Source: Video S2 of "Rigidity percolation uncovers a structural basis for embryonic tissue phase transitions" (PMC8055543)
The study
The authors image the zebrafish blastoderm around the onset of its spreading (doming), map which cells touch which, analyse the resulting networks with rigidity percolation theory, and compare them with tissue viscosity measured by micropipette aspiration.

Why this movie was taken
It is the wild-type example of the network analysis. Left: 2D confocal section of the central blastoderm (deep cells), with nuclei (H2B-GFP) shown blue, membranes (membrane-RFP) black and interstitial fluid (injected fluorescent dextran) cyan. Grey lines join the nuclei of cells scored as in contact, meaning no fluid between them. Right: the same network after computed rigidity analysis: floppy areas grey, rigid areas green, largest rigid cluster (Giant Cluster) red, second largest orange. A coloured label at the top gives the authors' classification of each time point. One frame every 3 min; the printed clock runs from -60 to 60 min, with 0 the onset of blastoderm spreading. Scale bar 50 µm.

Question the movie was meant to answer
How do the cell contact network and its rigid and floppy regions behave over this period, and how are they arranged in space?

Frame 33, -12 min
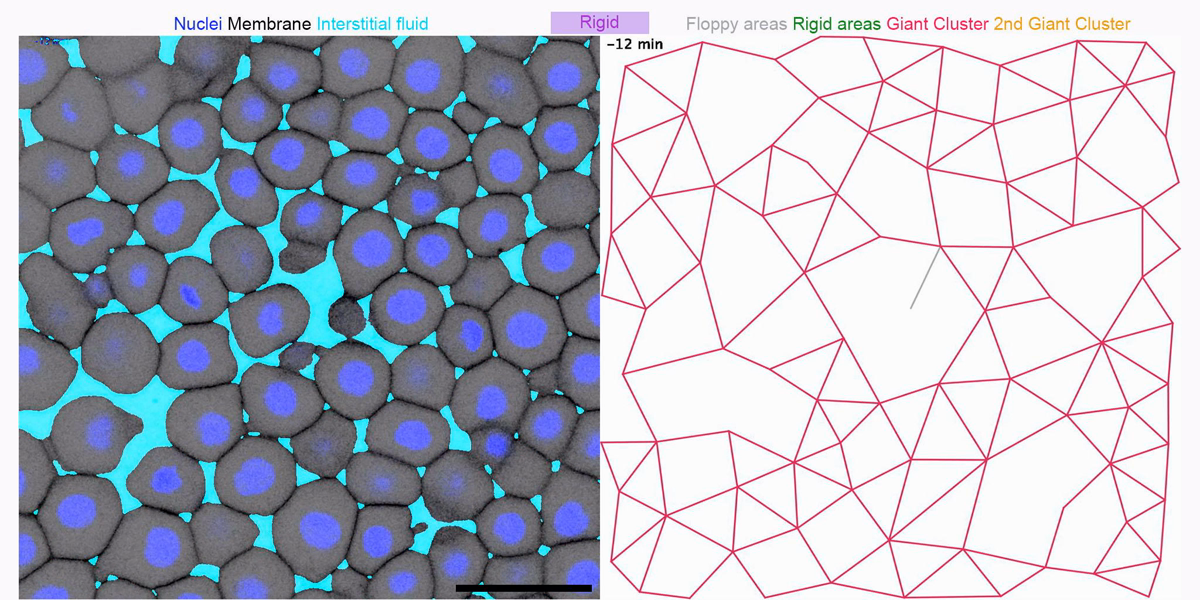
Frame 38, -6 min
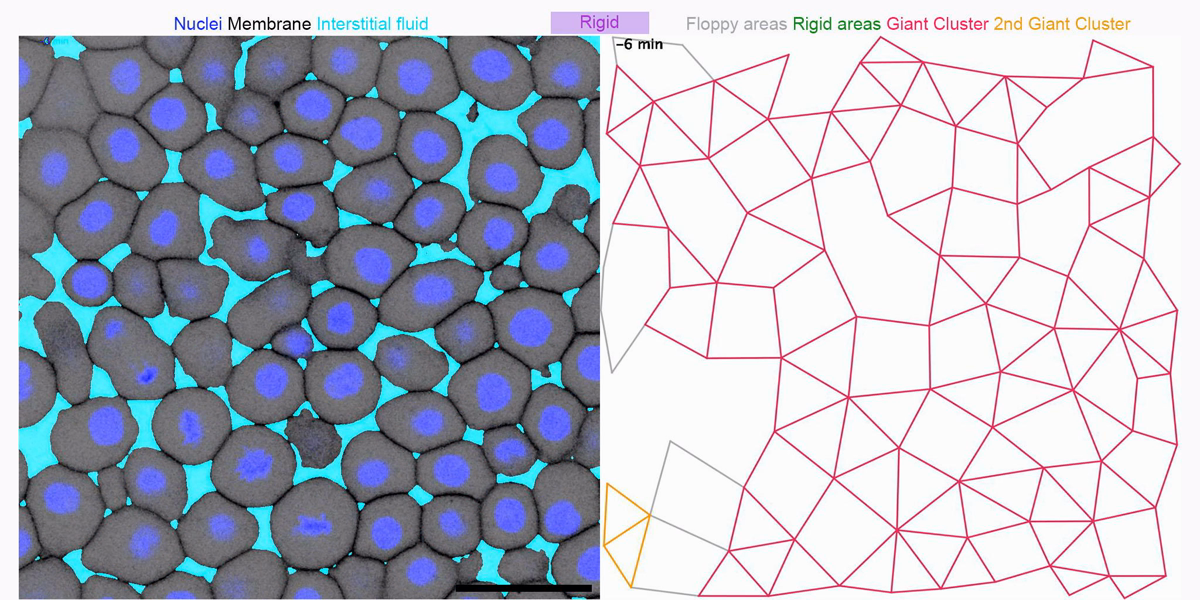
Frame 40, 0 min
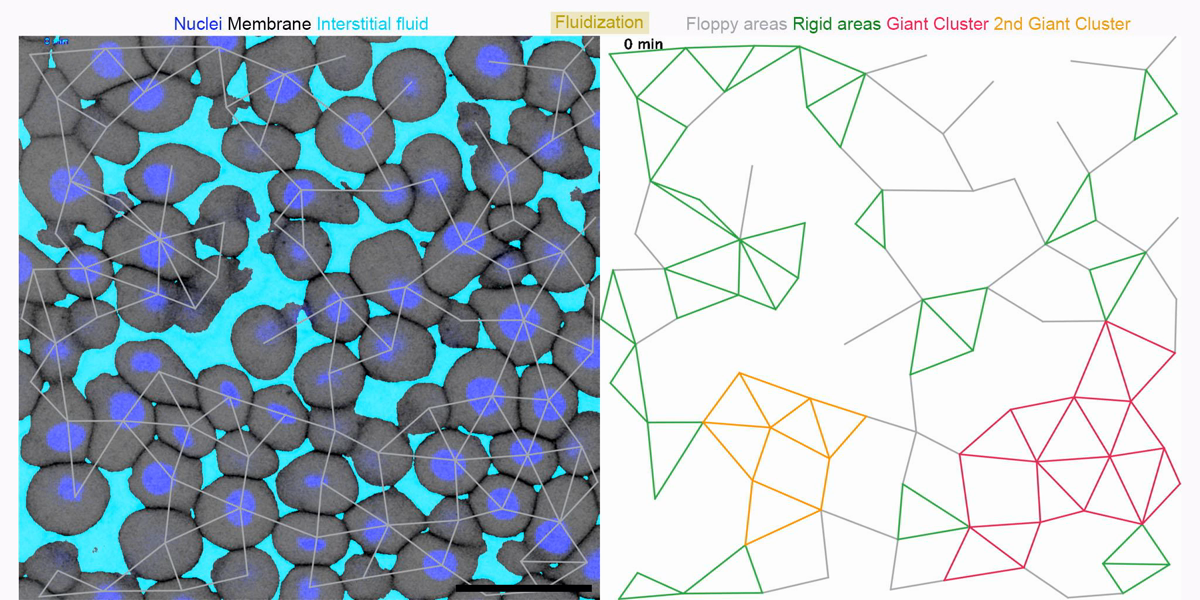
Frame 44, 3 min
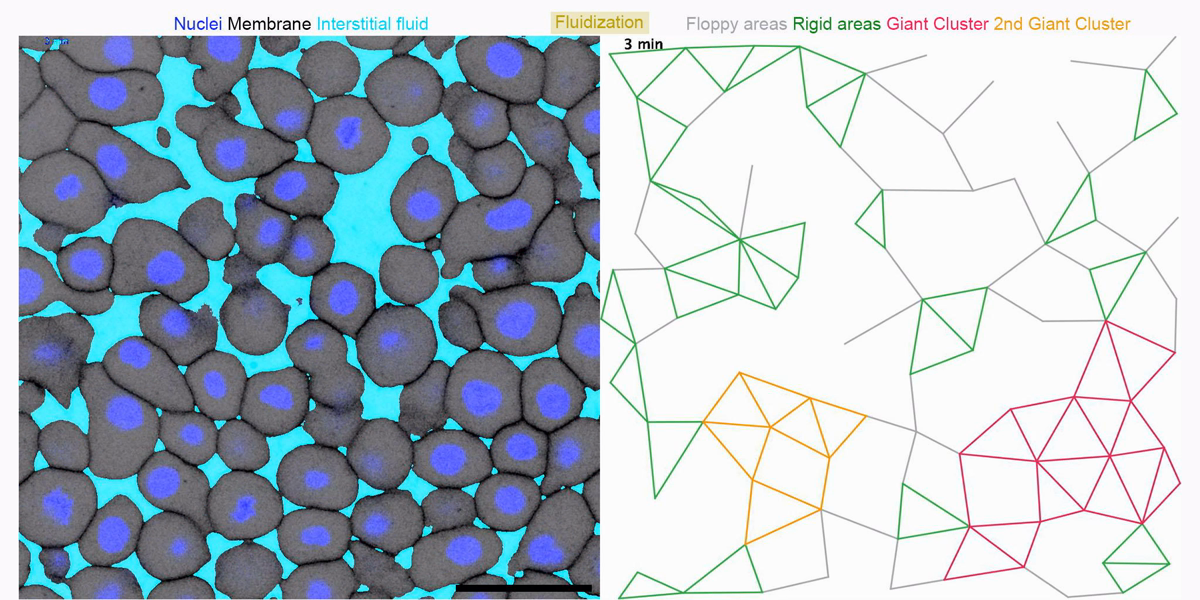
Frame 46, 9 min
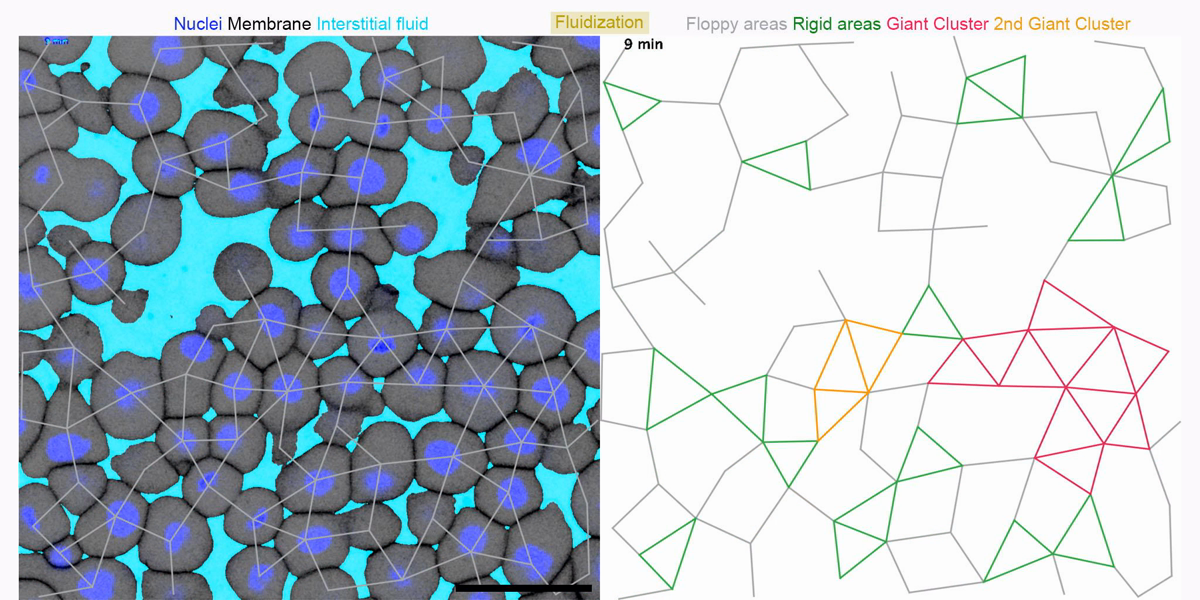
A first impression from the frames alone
Interstitial fluid nearly doubles in one 3 min step as tissue-wide rigidity is lost. Seen: by the notes' estimates fluid rises from about 9% to 16% of the section between -3 and 0 min, after growing only slowly before, and many cell outlines change at once with ragged profiles appearing. Established: deep cells cannot change total volume much in minutes, and losing a few contacts near a rigidity threshold can free a network abruptly. Inference: fluid held elsewhere (deeper tissue, or the space near the yolk or enveloping layer) may drain into this plane when contacts give way, or pooled fluid may pry contacts open. A shift in section depth could give the same jump.

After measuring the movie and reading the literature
Fluid gaps open suddenly as fish blastoderm softens
In one wild-type fish embryo, the fluid between cells jumps from about 10% to 15% of the imaged section in one 3-minute step, mainly in its upper half; the paper already reports the matching drop in cell packing, and this movie cannot show where the fluid comes from or whether the section changed depth.

As the zebrafish blastoderm starts to spread, its deep cells lose contact and fluid-filled gaps open. The reader saw them widen abruptly between -3 and 0 min and suggested that fluid drained in from elsewhere. Three tests that this needs cannot be run: there is no depth stack, no faster series and no second wild-type fluid movie.

The jump is there, in 1 of 1 wild-type movie. Fluid rises from 9.6% to 15.1% of the section, the largest of 39 steps and 4.6 SD of the others. It is 1.57-fold, not nearly double. All four quadrants rise, but a large rise lasts only in the upper two, mostly as a few bigger pools. An almost equal fall follows at +15. The Chk1 movie, a perturbation, has no lasting step near 0.

The movie does not show rigidity vanishing in that step: its network is redrawn every 9-12 min, and the maps at -6 and -3 copy -9. A contact proxy falls from 0.72 to 0.61 in the same frame, but it uses the same fluid mask, and an equal fall at -27 brought little fluid. No order of cause can be read.

The section's content also changes. In-plane nuclei fall 18% while cell area falls 6%, whereas the paper's mean nuclear density is steady from -10 to 0 min (Fig S1D). Cells may have left the plane, or the plane may have moved. Against this, cells remain matchable above chance, the state lasts several frames, opening pools could themselves displace cells, the share of anuclear cell area was nearly as high at -21, and the nuclear gain at +15 resembles other late gains and may include divisions. A depth contribution is therefore only inferred.

Gap opening itself is reported. Fig S1E plots cell fraction falling from about 0.90 to 0.85 over the same interval; this movie gives 0.912 to 0.849. Contacts fall alike in layers 1-2 and 3-4 and in 3D (Fig S1K, L). The authors link the loss to cell-cell tension, which peaks at 0 min (Fig 4B'), and to divisions. Fig 3 has only 30-min stills.

My reading is reported fluidization, perhaps sharpened in this embryo by cells changing depth (about 0.5; gap opening at least partly real, about 0.8). What is left as new is the 3-min sharpness in one embryo. The fluid's source is untested, and I found no account of it for this stage in the papers searched.

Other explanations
1) Fluidization alone, no depth contribution: about 0.25. For: paper means match and gaps persist. Against: steady nuclear density in the paper but -18% here.
2) Mainly a change of section depth: about 0.15. For: nuclear loss, reversal at +15. Against: duration, population means, unchanged drift and brightness, two quadrants not lastingly changed.
3) Fluid drains into this plane from deeper or yolk/EVL spaces as contacts give way: about 0.06 as main cause. For: extra fluid sits in few large pools. Against: contacts fall alike in layers 1-2 and 3-4 (Fig S1K; connectivity, not fluid volume). No source seen.
4) Pooled fluid pries contacts open: about 0.03. Fluid and contacts change in the same frame, so order is unreadable. The paper ties contact loss to raised cell-cell tension and divisions.
5) Display or threshold artefact: about 0.01.

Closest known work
Nearest: PMC8055543 (source, opened): same drop in cell fraction and contacts at onset of spreading. Left as new: only the 3-min sharpness in one embryo and the concurrent loss of nuclei from the plane, neither replicated.
PMC13271890 (passages): same tissue; cell fraction, tension and connectivity cross critical points together; fluid altered through the EVL (MZpky, explants) and relative surface tension named the main control. Fluid redistribution is described during later solidification, not this step.
PMC10945604 (passages): models viscosity against packing fraction from these data; no fluid timing found.
PMC5450835 (passages): graded fluid in the gastrula germ ring, suggested osmotic inflow across the EVL; later stage.
PMC5364273 (passages): doming mechanics with fixed total volume; no fluid step found.
Petridou et al. 2019 was not retrieved; known here only as cited by the source.

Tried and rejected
Splice to another field: rejected by above-chance matching. In-plane drift: best shift 3 px. Colour or noise break: none beyond that of every overlaid frame. First nuclear mask was fragmented by overlay lines, so lines were filled and nuclei recounted. Ordering fluid and contacts: both change in the same frame, and contact proxy reuses the fluid mask. Anuclear profiles as proof of depth shift: set aside, since area share at 0 (16%) is close to that at -21 (13%) and segmentation is rough. Fluid against nuclei over other steps (rho -0.41, p=0.026): suggestive only, because gaps also displace nuclei. First draft's tissue-wide wording: narrowed after rereading quadrants.

